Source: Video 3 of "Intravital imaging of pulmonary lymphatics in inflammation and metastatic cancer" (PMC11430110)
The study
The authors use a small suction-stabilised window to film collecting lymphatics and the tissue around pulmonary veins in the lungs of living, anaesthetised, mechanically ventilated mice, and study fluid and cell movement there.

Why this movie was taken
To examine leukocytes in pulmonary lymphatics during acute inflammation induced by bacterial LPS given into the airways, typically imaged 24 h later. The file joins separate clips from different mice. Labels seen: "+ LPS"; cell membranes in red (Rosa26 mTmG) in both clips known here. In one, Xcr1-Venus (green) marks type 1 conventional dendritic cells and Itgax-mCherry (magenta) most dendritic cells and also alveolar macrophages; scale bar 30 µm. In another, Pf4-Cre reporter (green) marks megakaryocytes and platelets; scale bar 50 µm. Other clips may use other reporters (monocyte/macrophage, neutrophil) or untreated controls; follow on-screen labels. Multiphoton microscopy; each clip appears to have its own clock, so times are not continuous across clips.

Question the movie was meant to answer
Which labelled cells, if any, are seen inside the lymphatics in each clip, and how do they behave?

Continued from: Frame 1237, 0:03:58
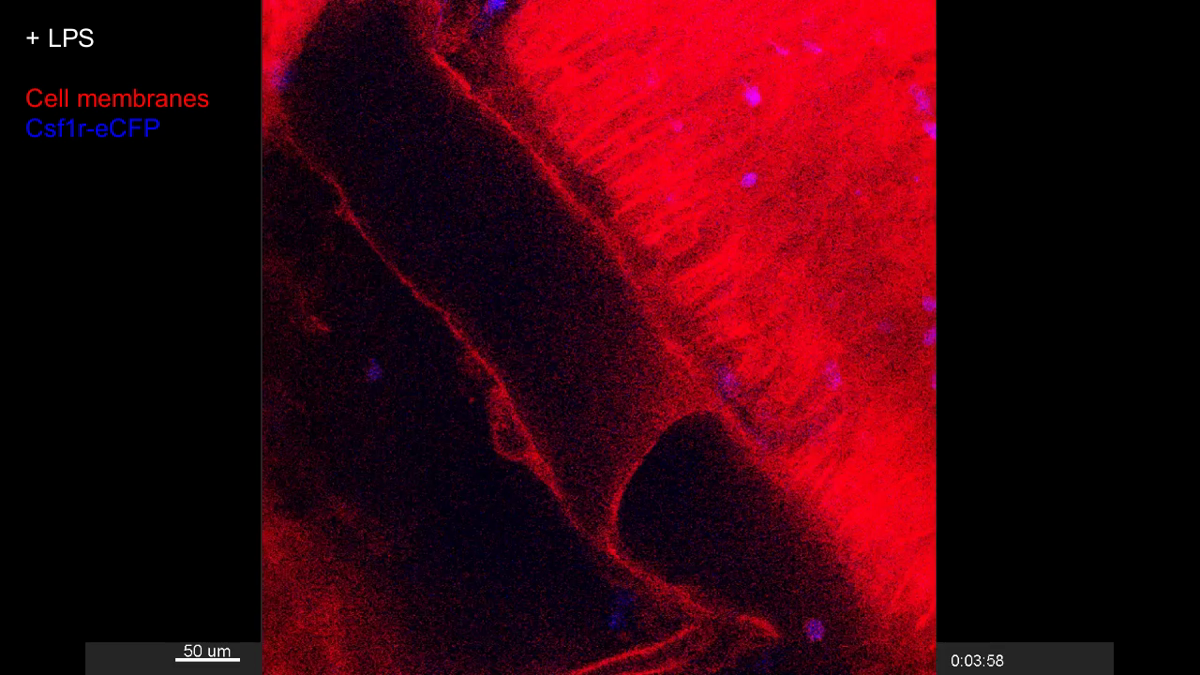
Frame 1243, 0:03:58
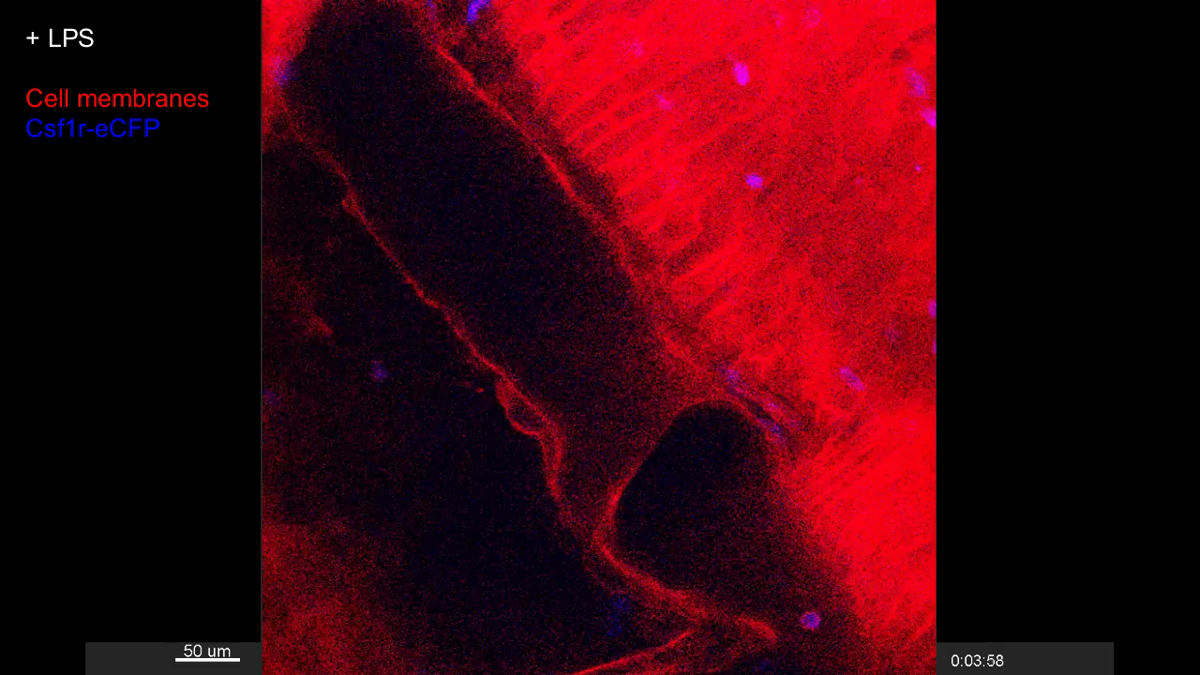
Lymph brings no new cells in this fraction of a second; the whole tissue moves while the vessel is being scanned. Both lymphatic walls appear kinked at the same level just upstream of the valve, and tissue on the venous side is displaced there too. Tissue above and below has shifted by different amounts, up to about 20 µm among the Csf1r⁺ cells toward the vein. A breath or heartbeat caught during a line-by-line scan would produce this, so it does not show the lymphatic itself being squeezed. The leaflet bounds the same pocket, with no clear opening.

The round Csf1r⁺ cell beyond the valve stays, moving only a few micrometres. A membrane rim now shows around its reporter signal. Slight backflow or tissue motion could explain so small a step, so it neither proves nor excludes adhesion.

At the leaflet base, Csf1r signal now forms a line of elongated patches outside the lumen, probably perivascular cells stretched by the same motion or brought into focus rather than new arrivals.

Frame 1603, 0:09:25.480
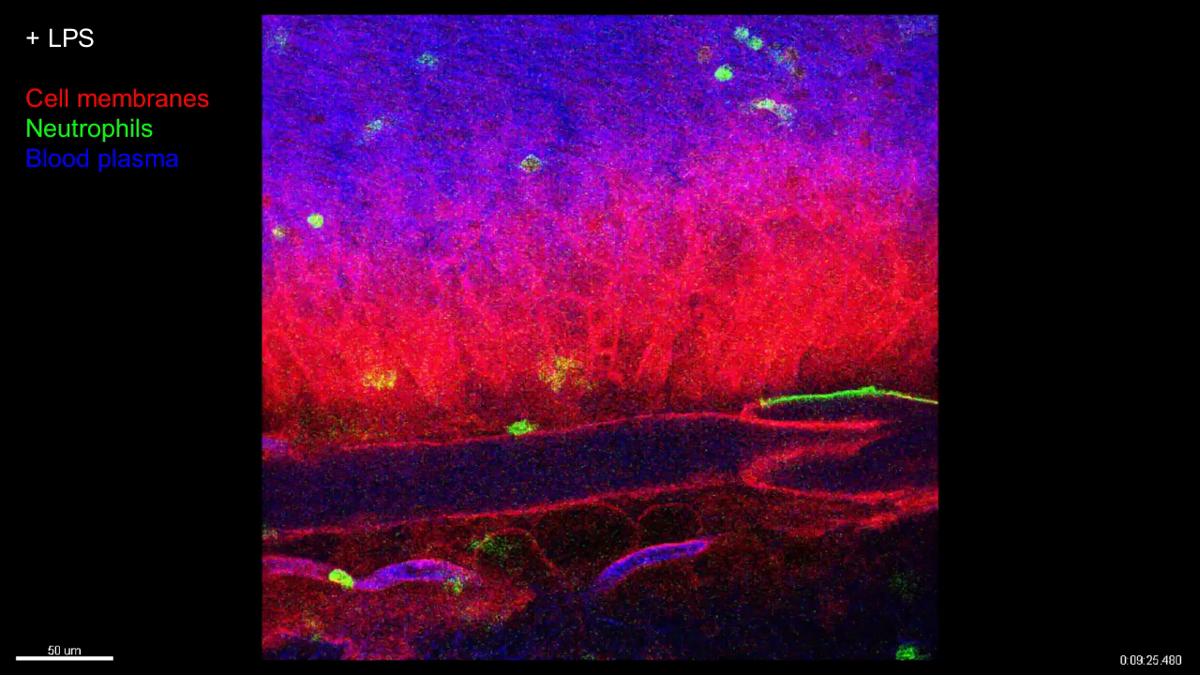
A neutrophil travels in inflamed-lung lymph, but slows along the wall and is swept back instead of being seen to cross the valve. In this third LPS-treated mouse, the labelled cell enters from upstream at about 9:12.5 and covers some 130 µm in little over a second, in surges. From 9:14 it creeps at about 11 µm/s, nearly stopping for a second, along the wall away from the vein, toward a funnel-shaped valve whose converging leaflets mark the forward direction. Membrane-only cells meanwhile pass it through the lumen, one advancing about 75 µm in 0.2 s while the neutrophil moves only about 3 µm. It then inches closer, stepping forward and slightly back, until 9:20.3. Within the next 0.2 s it lies about 40 µm upstream and farther from the wall, and then it is gone.

The authors label this an interaction with lymphatic endothelium. A cell touching the wall should still move at a fair fraction of mid-lumen speed, so such a lag favours rolling or brief tethering over slow near-wall lymph alone. The abrupt backward step fits release into reversing flow.

Most neutrophils lie elsewhere. One just outside the lymphatic on the vein side stays put, as does another in a break between plasma-filled microvessel segments, probably inside a capillary. In the vein, some hold position, probably adherent, while others come and go, probably rolling or carried in blood. The thin, persistent signal along the valve pocket is probably collagen or autofluorescence.

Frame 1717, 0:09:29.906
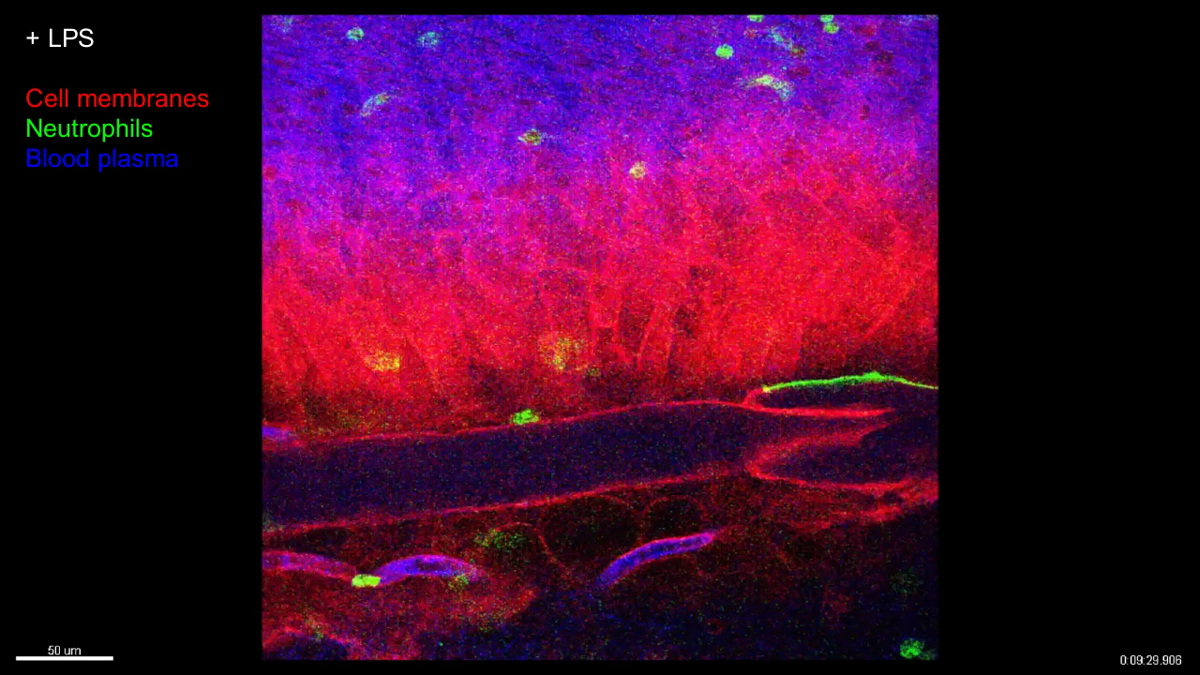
Over these 4.4 s the lymph carries no neutrophils, while blood-borne ones keep interacting with vessel walls. Lymph is still moving: a clump of membrane-only cells crosses the lumen at about 9:27.4–9:27.8, roughly 70 µm in 0.4 s. The valve leaflets barely change, and the neutrophil just outside the lymphatic wall stays put, so nothing shows it entering the lymph.

In the vein, one neutrophil jumps about 50 µm, passes a stationary, probably adherent one and then travels about 55 µm in 2.9 s, slowing from roughly 30 to 10–15 µm/s. That fits rolling: in inflamed venules elsewhere, selectins slow neutrophils this way before firm arrest, though slow blood near the wall remains possible. It has not stopped yet.

The neutrophil lying in the break between two plasma segments of the microvessel holds still, then elongates and advances about 10 µm within the last 0.8 s, consistent with squeezing along a narrow capillary in steps.

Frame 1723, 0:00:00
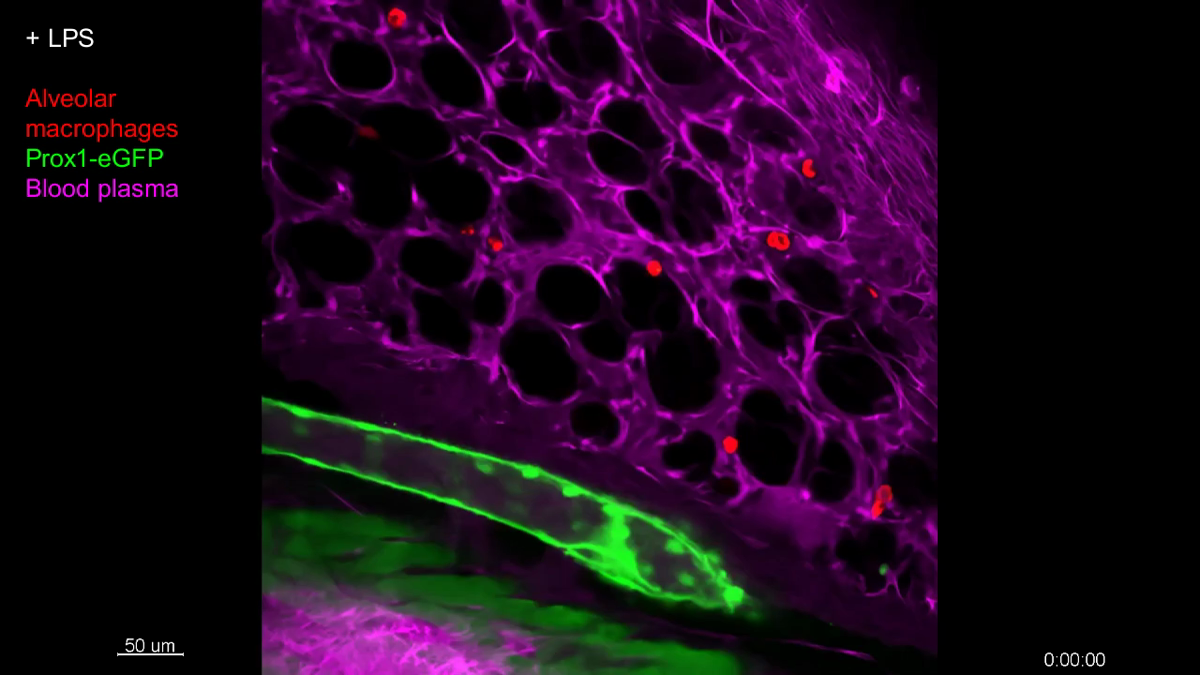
In a fourth LPS-treated lung, the alveolar macrophages are in the airspace region and none is seen in lymph. The clip changes here, so the fate of the rolling neutrophil is unknown. About ten labelled macrophages, most of the whole ones rounded and roughly 10–15 µm across, lie in or against alveoli whose walls are outlined by plasma-filled capillaries. The nearest is tens of micrometres from the lymphatic. Alveolar macrophages normally patrol and clear the airspaces, so this clip probably tests whether inflammation sends them into lymph.

Prox1-eGFP marks the lymphatic endothelium, with brighter swellings that are probably nuclei. A dense band across the vessel is probably a valve, where Prox1 is known to be high; flow direction is unclear. Weaker Prox1 signal in the adjoining striated layer fits cardiomyocytes of the pulmonary vein's sleeve, with plasma beyond.

Faint plasma signal in the lymphatic and surrounding tissue could be leaked tracer or out-of-focus light. A single frame cannot exclude later macrophage entry.

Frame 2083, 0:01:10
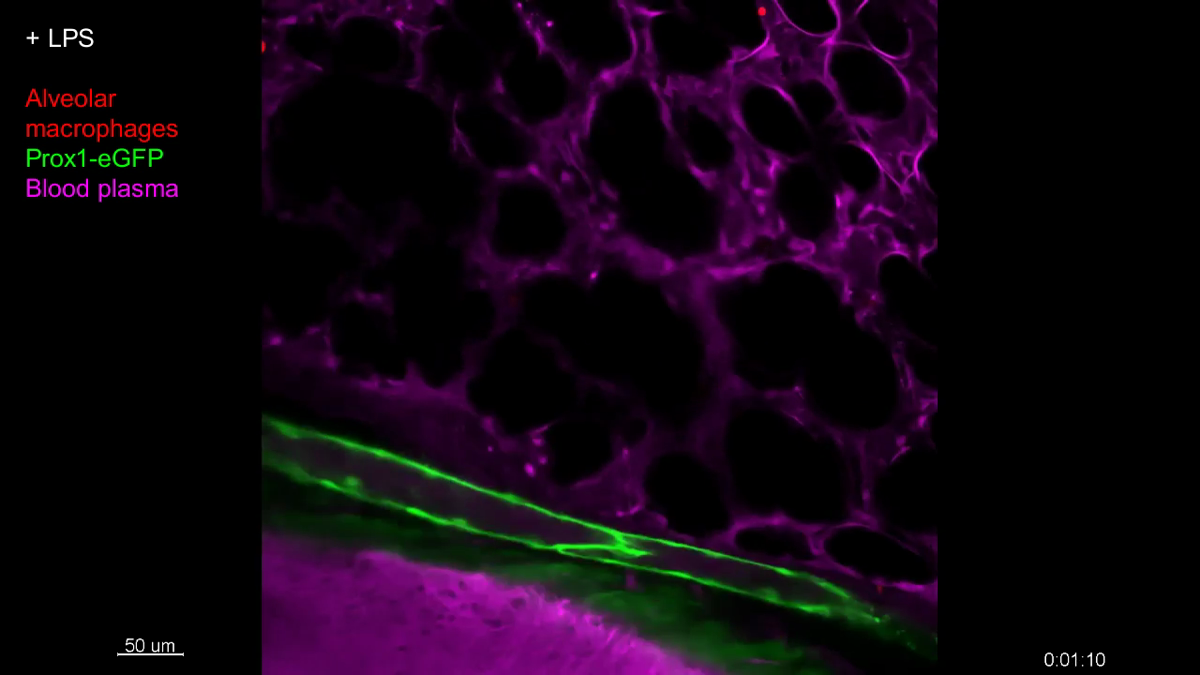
The lymph still carries no alveolar macrophages: none appears in the Prox1⁺ vessel at any sampled moment, although quick passages between samples could be missed. Most macrophages leave view within about 23 s as alveolar outlines and vein change together, so this is a shift in imaging depth or lung inflation, not migration. One at the upper tissue edge and a fainter one by an alveolar wall then stay roughly in place for tens of seconds, fitting sessile airspace cells.

The dense Prox1 band now resolves into curved leaflets enclosing a pocket, confirming a valve. Their joined tips point toward the vessel's tapering end, probably the forward direction.

The lymphatic looks narrower again and again, for example near 0:21, 0:37–0:38, 0:57 and now at 1:10, when about 34 µm at the valve falls to roughly 20 µm and the pocket flattens. It recovers within about a second each time. The alveolus beside the valve flattens at the same moments, so breathing or heartbeat is deforming, or shifting during the scan, the whole neighbourhood. This is not evidence that the lymphatic contracts, and it does not show whether any lymph flowed.

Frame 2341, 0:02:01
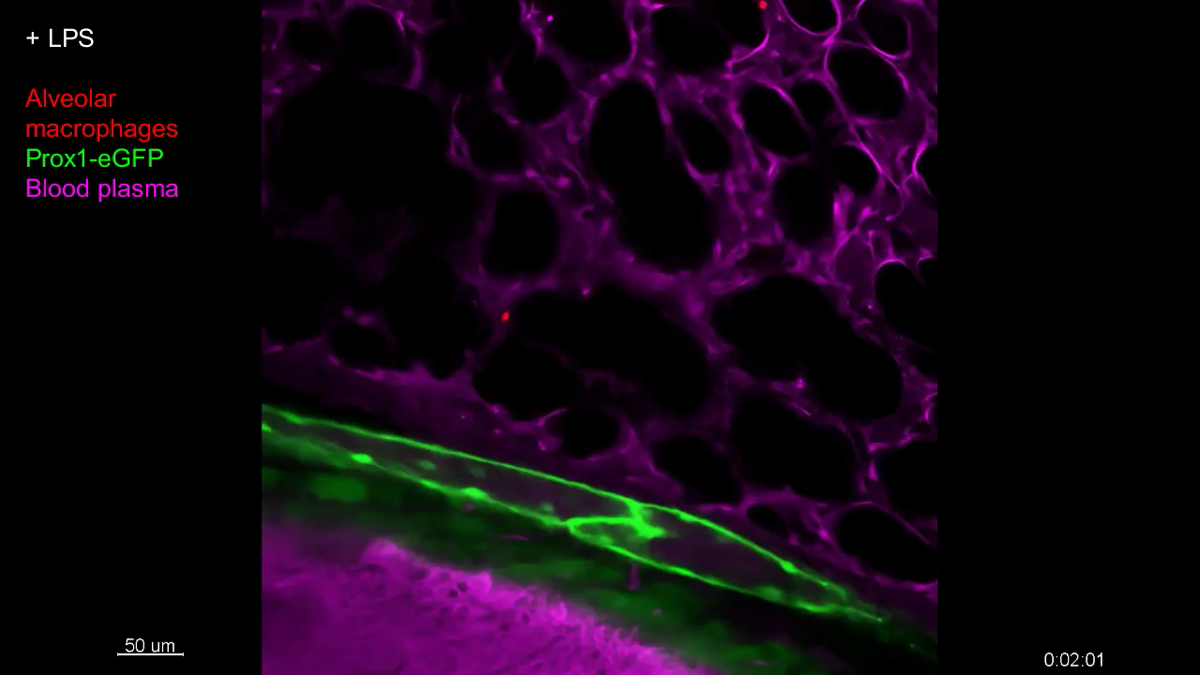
The lymphatic keeps narrowing briefly and recovering, but still carries no visible alveolar macrophage. By 1:11 the Prox1⁺ vessel is back to about 34 µm at the valve, yet it appears narrowed again at 1:23–1:26, 1:30, 1:37–1:39 and 1:46, to roughly 15–25 µm, each time returning within a second or two. The indentation falls sometimes upstream of the valve, sometimes at it and sometimes beyond, and the neighbouring alveolus tends to flatten too. Breathing or heartbeat moving the whole tissue, partly during a scan, explains this better than the lymphatic pumping itself. Prox1⁺ spots now inside the vessel outline look like endothelial nuclei of a wall cut at a glancing angle, not cells in lymph.

The valve deforms with the vessel. The pocket rounds out in some images and flattens in others, while the leaflet tips stay joined. Fluid filling the pocket from downstream and pressing the leaflets shut could contribute, but without cells as tracers, flow cannot be read.

The macrophage at the tissue edge stays put. Another brightens at 2:01 against an alveolar wall, about 100 µm from the lymphatic. Signal had appeared there before, so it probably came into focus rather than migrated, in keeping with airspace residence.

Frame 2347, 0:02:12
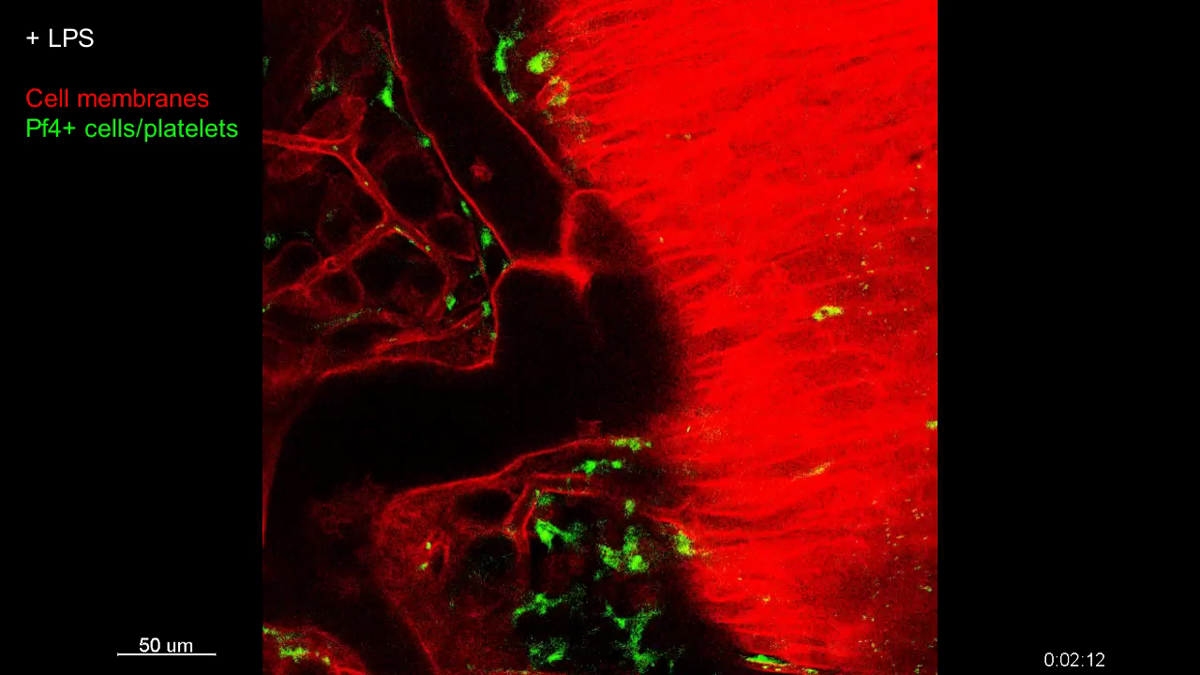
In a fifth LPS-treated lung, Pf4-lineage cells surround the collecting lymphatic but none is clearly inside it. The clip changes here, so the alveolar macrophages were not seen to enter lymph before the cut.

Two leaflets converge from opposite walls, with a dark pocket behind one, so lymph probably runs from the narrower segment into the wide, bending one. A membrane-only cell about 10 µm across lies upstream, so the lymph carries at least one cell without the reporter.

Pf4⁺ cells sit along the outer wall, beside alveoli and clustered in a dim pocket next to the striated venous muscle, probably perivascular connective tissue, although another vessel lumen is possible. Many are irregular or branched and about 10–20 µm long, too large for single platelets. In other work Pf4-Cre also recombines in a sizeable share of other myeloid and lymphoid cells (PMC3531453), so they need not be megakaryocytes and could include macrophages. Micrometre-sized spots in the muscle could be platelets in its capillaries or autofluorescence. One frame cannot show whether any cell moves into lymph.

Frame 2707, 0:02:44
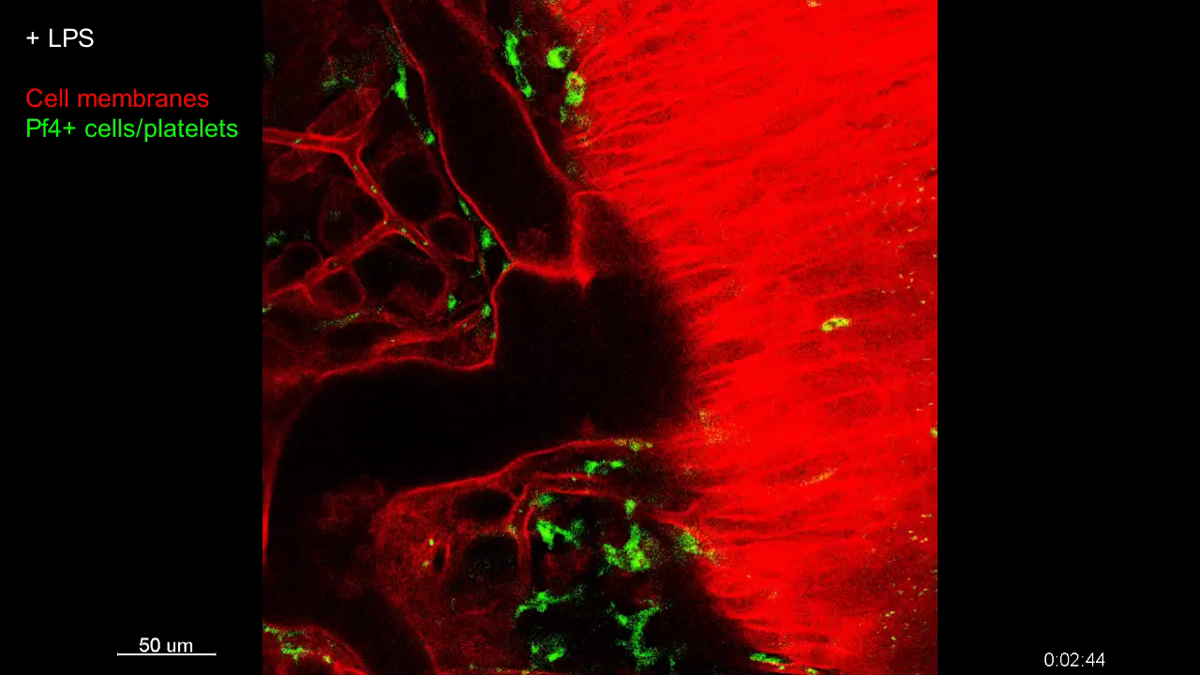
Lymph carries cells without the reporter through the valve, while Pf4-lineage cells stay outside the lymphatic. The membrane-only cell upstream hovers in the leaflet funnel until 0:02:14, then within about half a second lies just beyond the leaflet tips, nearly 50 µm on, so flow runs in the predicted direction at roughly 100 µm/s. It follows the bend of the wide segment, pauses for about a second, and moves on by 0:02:18. A second cell enters the funnel at 0:02:21, and a similar one lies beyond the leaflets by 0:02:24; another appears beyond them at 0:02:35. Stop-and-go transport at these speeds is passive carriage by pulsing lymph. A faint cell is back in the funnel by 0:02:44.

The branched Pf4⁺ cells beside the venous muscle keep their arrangement for 32 s, which favours sessile perivascular cells, probably macrophages, over a flowing vessel lumen. A Pf4⁺ cell with a dark centre, perhaps its nucleus, also stays embedded in the muscle and moves only with it.

The muscle edge repeatedly draws away from this pocket and returns, and the leaflets flex between T- and V-like outlines. Ventilation or venous beating probably deforms both, and distorts some passing cells into streaks, though focal shift could contribute; the leaflet tips show no clear opening.

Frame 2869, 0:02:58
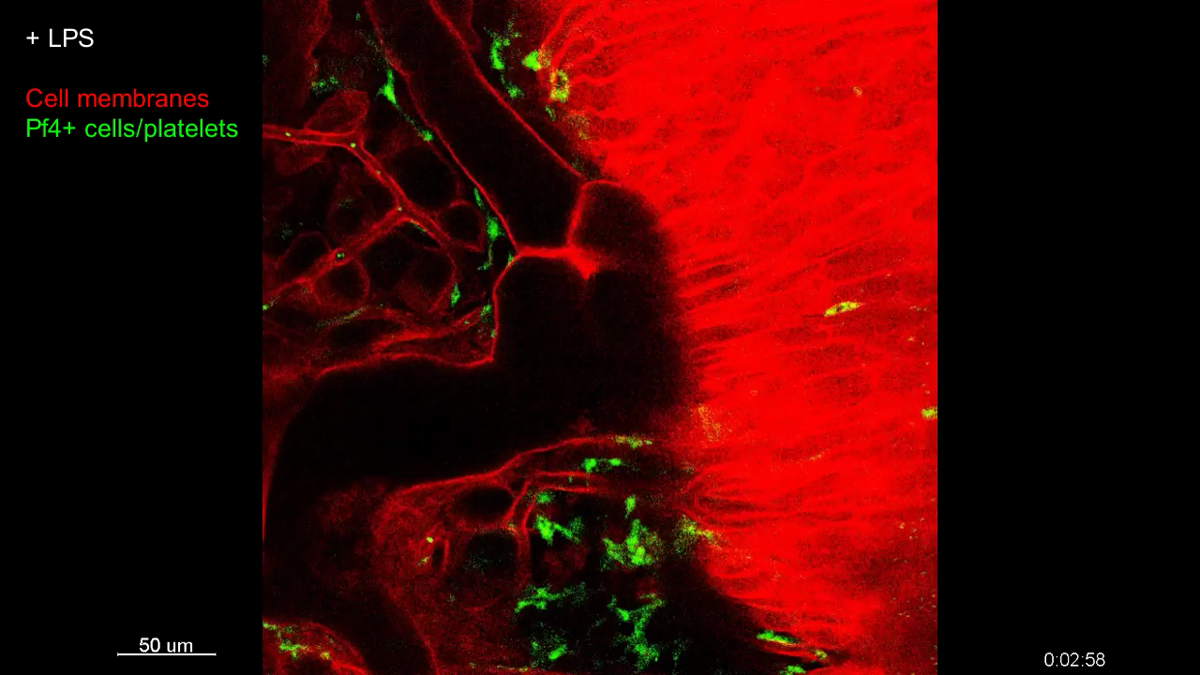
Lymph is probably carrying another reporter-negative cell away through the valve, while Pf4-lineage cells remain outside. The faint membrane-only cell hovers in the upstream funnel until about 0:02:47. By 0:02:48 a similar one lies about 35 µm beyond the leaflet tips, where it wavers for roughly a second before moving about 50 µm farther into the wide segment in under a second. That fits pulsed, passive carriage in the same forward direction as the earlier crossing, although the moment of passage falls between samples. The lumen then looks empty.

The lymphatic bulges toward the venous muscle at 0:02:46 and 0:02:53. In between, the muscle edge pulls back from the perivascular pocket instead, so deformation is uneven and reversible. The leaflets become V-shaped at 0:02:53–0:02:55, then T-shaped again, still joined.

Branched Pf4⁺ cells keep their places, as expected of residents. Tiny round Pf4⁺ spots in the alveolar walls change between samples, so some are probably platelets in capillary blood.

